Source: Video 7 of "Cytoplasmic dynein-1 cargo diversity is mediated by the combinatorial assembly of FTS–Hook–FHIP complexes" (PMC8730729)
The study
The authors ask how one microtubule motor, dynein, can carry many different cargos in human cells. They study the Hook and FHIP adaptor protein families using protein-interaction mapping, single-molecule motility assays and live-cell imaging.

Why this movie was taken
It tests FHIP2A against a classic secretory cargo. A live human U2OS cell with its own FHIP2A knocked out expresses FHIP2A-TagRFP-T-V5 (magenta) and temperature-sensitive EGFP-VSV-G (green). VSV-G is held in the ER at 40°C; at 32°C it is released to travel to the Golgi and then to the plasma membrane. The cell was kept at 40°C for about 12 h, and imaging began after lowering to 32°C. Single-plane spinning-disk confocal, channels acquired one after the other, about one image per second; the printed clock runs 0.00 to 58.85 s. Scale bar 5 µm. Left: whole view, merged. Right: enlargements of the yellow box (top set) and white box (bottom set); each shows VSV-G, FHIP2A and merge from top to bottom.

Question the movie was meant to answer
Does FHIP2A appear on moving VSV-G cargo, and if so, on which structures?

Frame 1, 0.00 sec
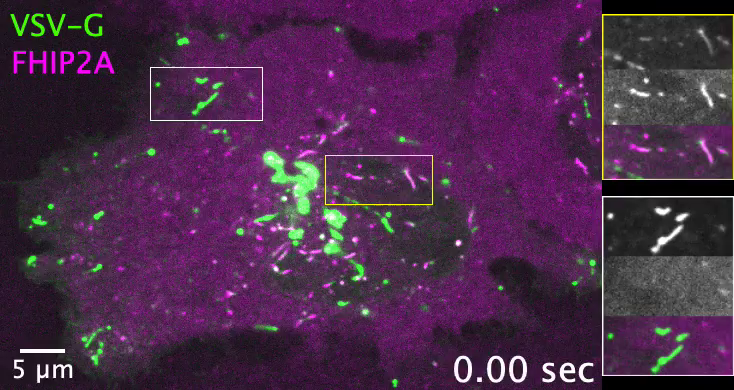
This cell is running a pulse of secretion. At 40°C misfolded VSV-G is held in the ER; at 32°C it folds, leaves at ER exit sites and reaches the Golgi in carriers that, in other cells, dynein draws along microtubules toward the cell centre. Post-Golgi carriers then take it to the plasma membrane, typically by kinesin. FHIP proteins bind FTS and Hook adaptors, and Hooks recruit and activate dynein, so FHIP2A could specify which membranes the motor picks up. The knockout background means no untagged FHIP2A competes with the tagged protein.

The pulse is already well under way at clock zero: VSV-G fills thick, convoluted juxtanuclear membranes, probably the Golgi, and bright tubules and spots reach the cell edge. Much FHIP2A is diffuse, presumably cytosolic, but some is concentrated on thin tubules and puncta, many around the Golgi. In the yellow box these tubules also carry faint VSV-G, whereas the bright VSV-G tubules in the white box show no FHIP2A above background. FHIP2A therefore seems to mark a subset of VSV-G membranes, perhaps carriers between ER and Golgi, with the white-box tubules perhaps post-Golgi. One still cannot show direction, and sequential channel capture can offset moving signals slightly.

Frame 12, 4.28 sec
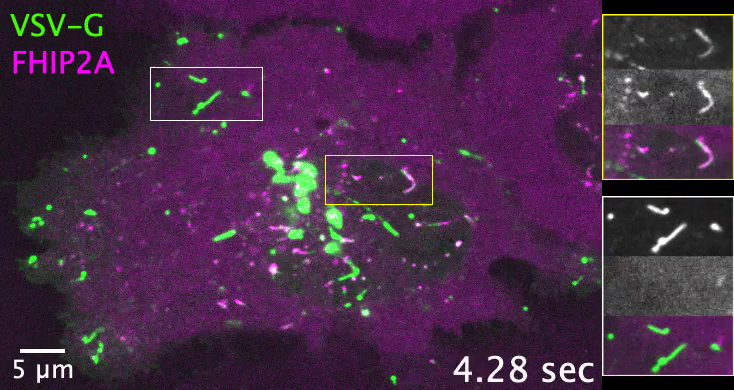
The cell is sending VSV-G outward from the Golgi on membranes without visible FHIP2A. One bright VSV-G tubule beside the Golgi stretches, then pulls clear and covers roughly 5 µm toward the periphery. Another, above the yellow box, travels about 7 µm farther from the Golgi. Speeds of about 1–2 µm/s fit motor-driven transport, probably kinesin moving post-Golgi carriers, although neither motor nor microtubules are labelled. Traffic isn't only outward: in the white box a short bright VSV-G piece moves about 3 µm toward the Golgi, and only meets a small FHIP2A spot near the box edge. So bright, FHIP2A-negative membranes are probably post-Golgi, but can move either way.

The FHIP2A membranes behave differently. In the yellow box, the tubule bends from nearly straight to hooked without travelling far, and the dim VSV-G bends with it. That shared shape argues that both proteins sit on one membrane, not two crossing in the same place. Below the Golgi, a looped tubule carrying both collapses into a compact spot, perhaps by recoil or by one end losing its track. No clear FHIP2A run toward the Golgi is visible yet, so dynein transport remains untested here.

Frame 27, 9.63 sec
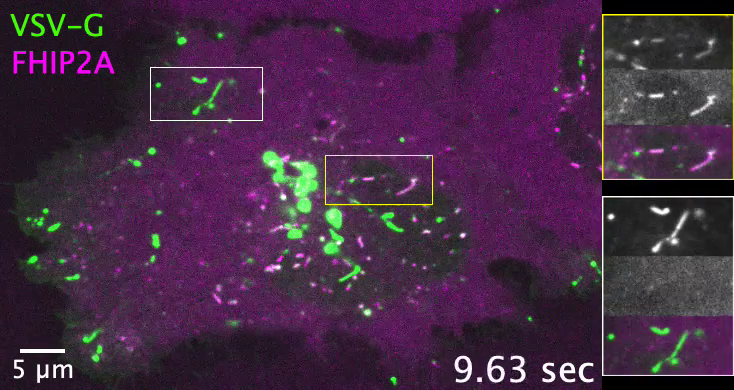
The cell continues outward export on carriers without visible FHIP2A. The VSV-G tubule that pulled clear beside the Golgi travels nearly 8 µm more toward the periphery, slowing from about 2 to below 1 µm/s as it shortens and turns. It has perhaps met a bend or crossing in its track, or its motors pull less steadily. The main white-box tubule stays near its place and lacks detectable FHIP2A. Next to the Golgi the separation is less strict: on a bent, bright VSV-G tubule just below it, FHIP2A lies along the arm nearer the Golgi for several seconds. This could be a FHIP2A domain or a thin tubule lying over it.

FHIP2A membranes mainly remodel. Below the Golgi, the compact spot re-extends in several directions, lengthens, then becomes a cluster of short pieces carrying both proteins. The collapse was therefore reversible. Several motors pulling on one membrane could do this, with fission perhaps following, although pieces could also enter the focal plane. In the yellow box, the hooked tubule partly straightens and VSV-G follows, strengthening the single-membrane reading. A shorter FHIP2A tubule beside it lengthens and shifts about 1 µm away from the Golgi, so FHIP2A does not by itself mean inward movement.

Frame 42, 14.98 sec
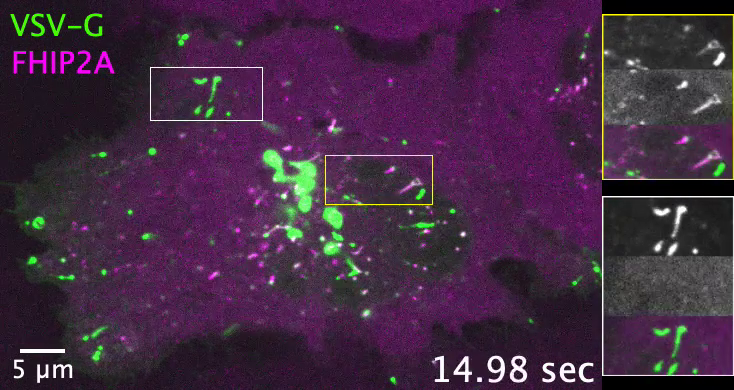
The cell keeps the two sets of VSV-G membranes distinct even when they come close together. In the yellow box, a bright VSV-G carrier enters from below and comes alongside the FHIP2A tubule, still moving at about 1 µm/s, without showing FHIP2A itself. The FHIP2A signal on its neighbour therefore isn't bleed-through from VSV-G, nor simply a matter of how much VSV-G a membrane carries.

That FHIP2A tubule forks, extends a side arm away from the Golgi and then pulls it back, with VSV-G following the branched outline. Motors pulling along crossing microtubules could do this. Its shorter neighbour shifts another 2 µm or so away from the Golgi, then shortens, so there is still no clear inward run. Thin tubules carrying both proteins now lie against the lower Golgi; they could be arriving, leaving or only overlapping.

In the white box, the FHIP2A-negative tubule shortens, re-extends and ends as separate pieces, suggesting fission, though a thin link or an out-of-focus segment could remain.

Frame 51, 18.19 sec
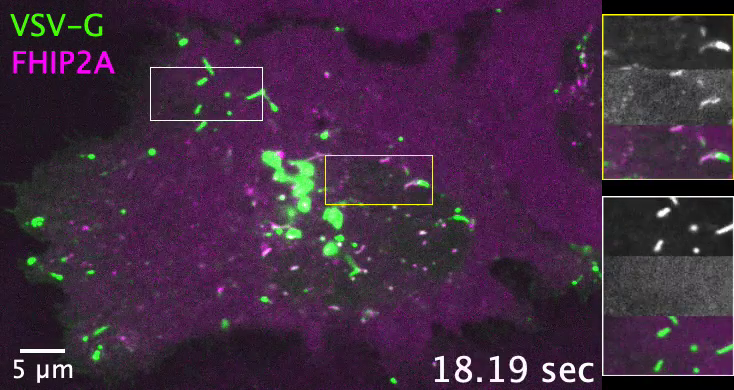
The cell is moving its FHIP2A-negative VSV-G membranes independently, which strengthens the earlier reading that the white-box pieces had separated. The tubule there runs about 3 µm toward the nearby cell edge, at roughly 1 µm/s, while one of the short pieces below it moves about 2 µm the opposite way. A new VSV-G tubule approaches from the Golgi side, probably another post-Golgi carrier, and bends sharply as it enters the box, again without detectable FHIP2A.

In the yellow box, the FHIP2A tubule sends out a thin arm, then a short piece carrying both proteins lies apart from a shorter main tubule. Pulling followed by fission could produce this, though a link could be out of focus. The bright VSV-G carrier slides about 2 µm outward to the box edge, then backs about 1 µm and overlaps the tubule's outer end. FHIP2A does not spread along its bright length, so contact or overlap is likelier than complete mixing. A reversal within a second suggests that opposing motors, or a change of track, act on this carrier too. No sustained run toward the Golgi is clear.

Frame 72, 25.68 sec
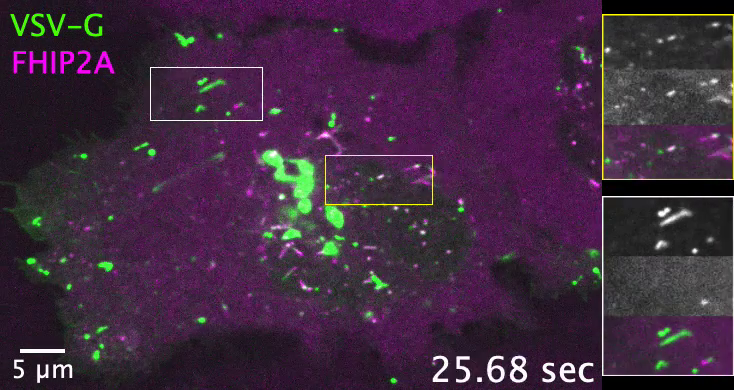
The cell moves both classes of membrane in both directions, so direction alone does not distinguish them. In the yellow box the FHIP2A tubule divides, or parts from a second one: one piece stays, while another carrying dim VSV-G runs away from the Golgi, about 2 µm beyond the box at 1 µm/s. It probably turns back, because its VSV-G lies nearer the Golgi by 24.61 s and branched FHIP2A membrane is at the box edge a second later. The bright carrier backs about 2 µm toward the Golgi, pauses beside shorter FHIP2A pieces, shifts outward and is gone by the end, gaining no visible FHIP2A.

Below the Golgi, the bent bright carrier straightens and slides about 2 µm outward past a FHIP2A piece that shifts much less, so FHIP2A lies first at its outer half, then at its inner end. That is how two separate membranes would pass. A branched FHIP2A tubule carrying some VSV-G now lies above the Golgi, by growth, arrival or a focus change.

In the white box, another bright VSV-G tubule enters from the Golgi side and stops beside a short piece. A small FHIP2A spot with faint VSV-G is visible there too, so FHIP2A is detectable in this region and its absence from the bright tubules is more convincing.

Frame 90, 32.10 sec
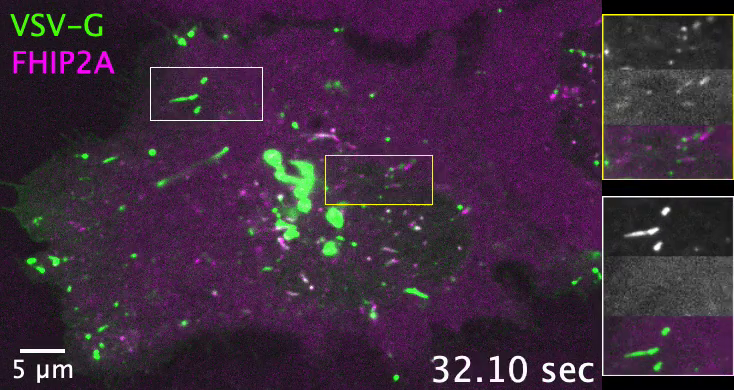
The cell sends more bright VSV-G membranes away from the Golgi without visible FHIP2A along their length. In the white box the recently arrived tubule meets a neighbour and slides about 3 µm nearer the cell edge. Below the Golgi, a branched carrier straightens and slides roughly 4 µm outward, mostly in the last 2 s. Between Golgi and periphery, a faint tubule over 8 µm long brightens, with both ends nearly fixed; it is probably anchored or under opposing pulls, and entering focus.

FHIP2A membranes mostly change shape in place. The tubule above the Golgi swings its arms while its base holds, and in the yellow box a tubule rounds into a spot carrying VSV-G, waits about 5 s, then is drawn out again, repeating the reversible collapse. The small white-box FHIP2A spot moves about 1 µm toward the Golgi in 2 s, with faint VSV-G, and is probably the spot at the box edge a second later, almost 3 µm from its start. About 1 µm/s inward would suit dynein, but the run is short and the motor unseen.

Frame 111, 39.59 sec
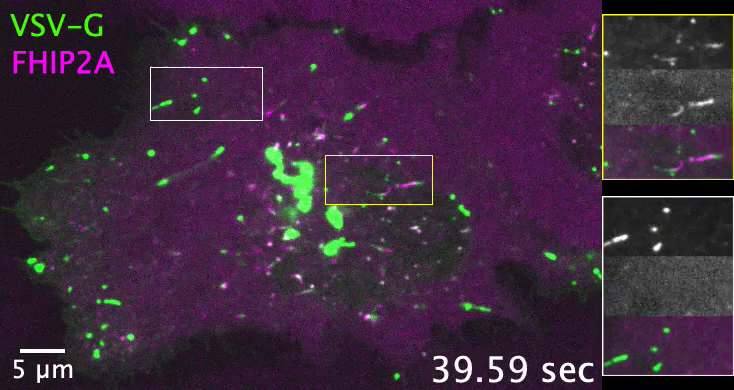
The cell now moves FHIP2A membranes toward and away from the Golgi within the yellow box. A tubule carrying FHIP2A and VSV-G enters from the side away from the Golgi, shifts almost 2 µm inward in about 1 s, then slows and bends in place. From the Golgi side, a second tubule carrying both proteins runs outward nearly 4 µm in about 2 s (35.31–37.45 s) and meets the first one's inner end. For about a second they lie end to end, then the second lies about 1 µm nearer the Golgi, separate again. They may have touched or briefly joined, or only shared a track. Both directions suit opposing motors, such as dynein and kinesin, though neither is labelled.

Bright VSV-G membranes continue outward without visible FHIP2A. In the white box, the tubule advances about 2 µm toward the cell edge and leaves a spot behind, by fission or by parting from a touching carrier. A lower Golgi element shows a new VSV-G arm. It is probably a carrier passing over it, not a bud: a VSV-G lobe had just left the neighbouring Golgi piece and crossed the gap, and the element gained signal as it arrived.

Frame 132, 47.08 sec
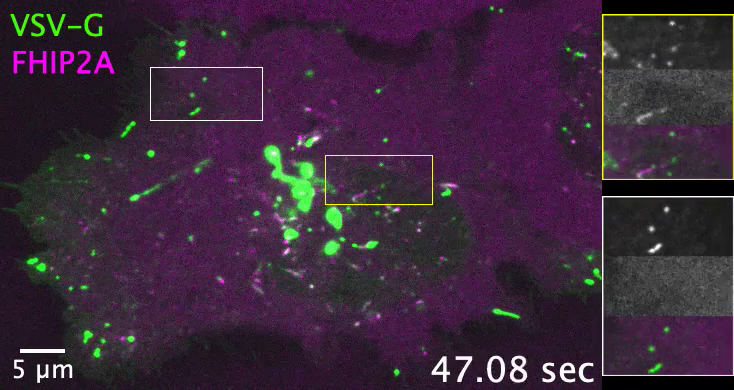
The cell now makes its clearest inward run of an FHIP2A membrane while another goes outward. The second yellow-box tubule returns about 3.4 µm toward the Golgi in 2 s, at 1.6 µm/s, with VSV-G moving along, then stays within about 1 µm. Speed and direction suit dynein drawing an ER-to-Golgi carrier, but the motor is unseen. The first tubule bends and straightens in place, then over the last 3 s leaves the box at about 1 µm/s, away from the Golgi. It ends beside a bright VSV-G carrier that moved about 2 µm the other way, yet the carrier shows no FHIP2A along its length. Opposing motors on FHIP2A membranes fit both runs.

The VSV-G carrier at the lower Golgi element slides clear within about 1 s. The element is no smaller than before the carrier came, so this was passage, not budding. FHIP2A appears first at the carrier's outer tip and finally at its inner end, as if it slid past a separate FHIP2A piece, though shared membrane remains possible. From the upper Golgi a faint VSV-G tubule about 2 µm long now reaches toward the yellow box, perhaps a forming post-Golgi carrier.

The white-box tubule travels almost 5 µm, then slows near the cell edge; no fusion is visible. The long tubule between Golgi and periphery advances 3–4 µm at its front, so any anchoring was temporary.

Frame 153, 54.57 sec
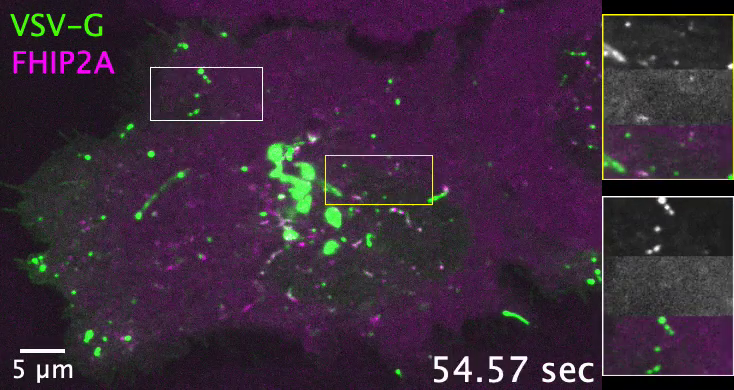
The cell keeps two of its FHIP2A pieces beside bright VSV-G carriers for longer than a passing contact, with different outcomes. Outside the yellow box, the FHIP2A tubule lengthens, shortens and swings. Its neighbouring carrier stretches roughly 2 µm toward the Golgi, and FHIP2A stays at the outer tip for about 7 s. That suggests a tether, perhaps even continuous membrane with FHIP2A confined to one domain, although shared microtubules could also keep them together.

Below the Golgi, the carrier and its FHIP2A piece part after about 4 s, FHIP2A remaining on the Golgi side. This favours separate membranes sliding past each other, although fission of a joined one is possible.

The upper Golgi extends its VSV-G tubule to about 3 µm, brighter and without visible FHIP2A, as expected of a carrier being drawn out, though part may be entering focus.

A VSV-G carrier near the cell edge runs about 3 µm back into the white box, mostly after 51 s, and becomes beaded without detectable FHIP2A. Inward transport therefore doesn't require visible FHIP2A. The long tubule bows, then shortens as its rear catches up with its slower front, as expected if the rear had been held and then released.

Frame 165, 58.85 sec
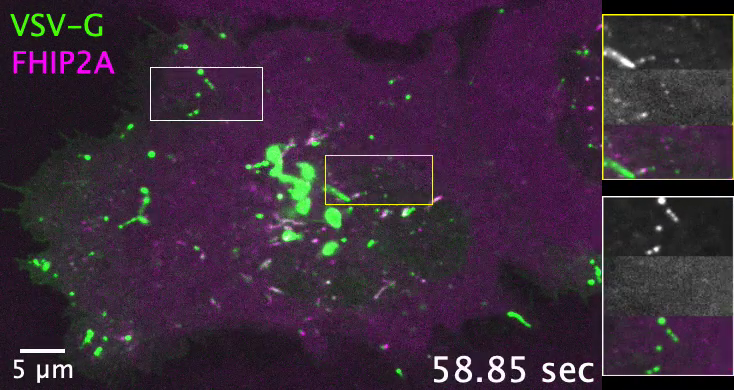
The cell now separates the pair outside the yellow box. The bright VSV-G carrier slides nearly 4 µm toward the Golgi and rounds up, leaving the FHIP2A tubule at the box edge; the two still touch at 56.71 s, with a gap over 1 µm a second later. That tubule briefly straightens, then shortens, and retains faint VSV-G. Release of a tether, fission of a joined membrane or the end of a shared track would all fit; any linkage was temporary. The carrier ends overlapping another FHIP2A piece at its inner end but gains no FHIP2A along its length.

The long VSV-G tubule between Golgi and periphery loses its straight form as its rear draws in, mostly in the first 2 s, and it ends branched, probably under pulls along different tracks. The tubule from the upper Golgi grows to about 4 µm, still attached and without visible FHIP2A, probably a forming carrier. On the Golgi's other side a beaded VSV-G row appears in the last second where a short FHIP2A piece had just lain. FHIP2A tubules carrying VSV-G reshape above and below the Golgi, while the white-box pieces hardly move.

FHIP2A thus does appear on moving VSV-G membranes, mainly thin, dim tubules around the Golgi, perhaps ER–Golgi intermediates. Dynein's part stays unproven here.

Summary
Released from the ER at 32°C, VSV-G folds, passes through the Golgi and goes on to the cell surface in membrane carriers. At 0 s the cell already has VSV-G in thick membranes beside the nucleus, probably Golgi, and in carriers out to the edge. Two classes of membrane then behave differently.

Bright VSV-G tubules without visible FHIP2A along their length leave the Golgi region at about 1–2 µm/s (from 0–4 s), and after 40 s one grows about 4 µm out of the upper Golgi. Most are probably post-Golgi carriers driven by kinesin, but some move inward or reverse (0–4 s, 17–26 s, after 51 s).

Thin, dim VSV-G tubules carrying FHIP2A lie mostly around the Golgi. They bend, fork, collapse, re-extend and probably divide (4–32 s). They also travel both ways: one piece runs outward at about 1 µm/s (22–25 s), and another runs nearly 4 µm outward (35–37 s), meets a second tubule, then returns over 4 µm toward the Golgi at about 1.5 µm/s (38–42 s). Opposing motors would explain this, but neither motors nor microtubules are labelled. Elsewhere, dynein drives ER-to-Golgi VSV-G carriers and kinesins restrain them (PMC4021352), and HOOK3 can engage both dynein and the kinesin KIF1C (PMC11996680).

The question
Partly answered. FHIP2A does appear on moving VSV-G membranes. At 0 s the yellow-box tubule carries both proteins; at 14.98 s VSV-G follows its forked FHIP2A outline, while a brighter VSV-G carrier beside it lacks FHIP2A, arguing against bleed-through. At 39.6–41.7 s both proteins run inward together. White-box bright tubules stay negative throughout, although separate FHIP2A spots are detectable there at 1–4 s and 23–28 s.

FHIP2A therefore marks a subset of VSV-G membranes. Their dim VSV-G and position near the Golgi suggest ER–Golgi intermediates. No compartment marker is present here, but in a companion movie of another cell FHIP2A overlaps Rab1A tubules, which supports this. Dynein dependence, and any need for FHIP2A in VSV-G transport, are untested in this movie. Diffuse FHIP2A fades by about a third by 58.85 s, and similarly in the neighbouring cell, so bleaching is likely and late negatives count less.

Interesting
1. FHIP2A tubules round up and are drawn out again within seconds (0–10 s, 26–32 s). Membrane tension working against several motors could do this. I am fairly sure of the shape changes, not the cause. Test: label microtubules, acutely inhibit dynein or kinesin, and image in 3D to exclude focus changes.

2. Bright VSV-G carriers repeatedly overlap a FHIP2A piece, then part: one slides past a piece that hardly moves (22–25 s), another parts after about 10 s with FHIP2A left on the Golgi side (41–51 s), and a third pair stays tip to tip for about 10 s (47–57 s). This could be tethering, division of a joined membrane, or shared tracks; the first case favours separate membranes. Confidence is moderate for the events, low for the cause. Test: simultaneous two-channel super-resolution imaging, correlative electron microscopy, and Rab1 and post-Golgi markers.

3. A long FHIP2A-negative tubule stays nearly fixed, advances, then shortens and ends branched (26–59 s). Temporary anchoring or pulls along crossing tracks could explain this. Confidence is moderate for the shape changes, low for the mechanism. Test: image microtubules and cut the tubule with a laser to look for recoil.

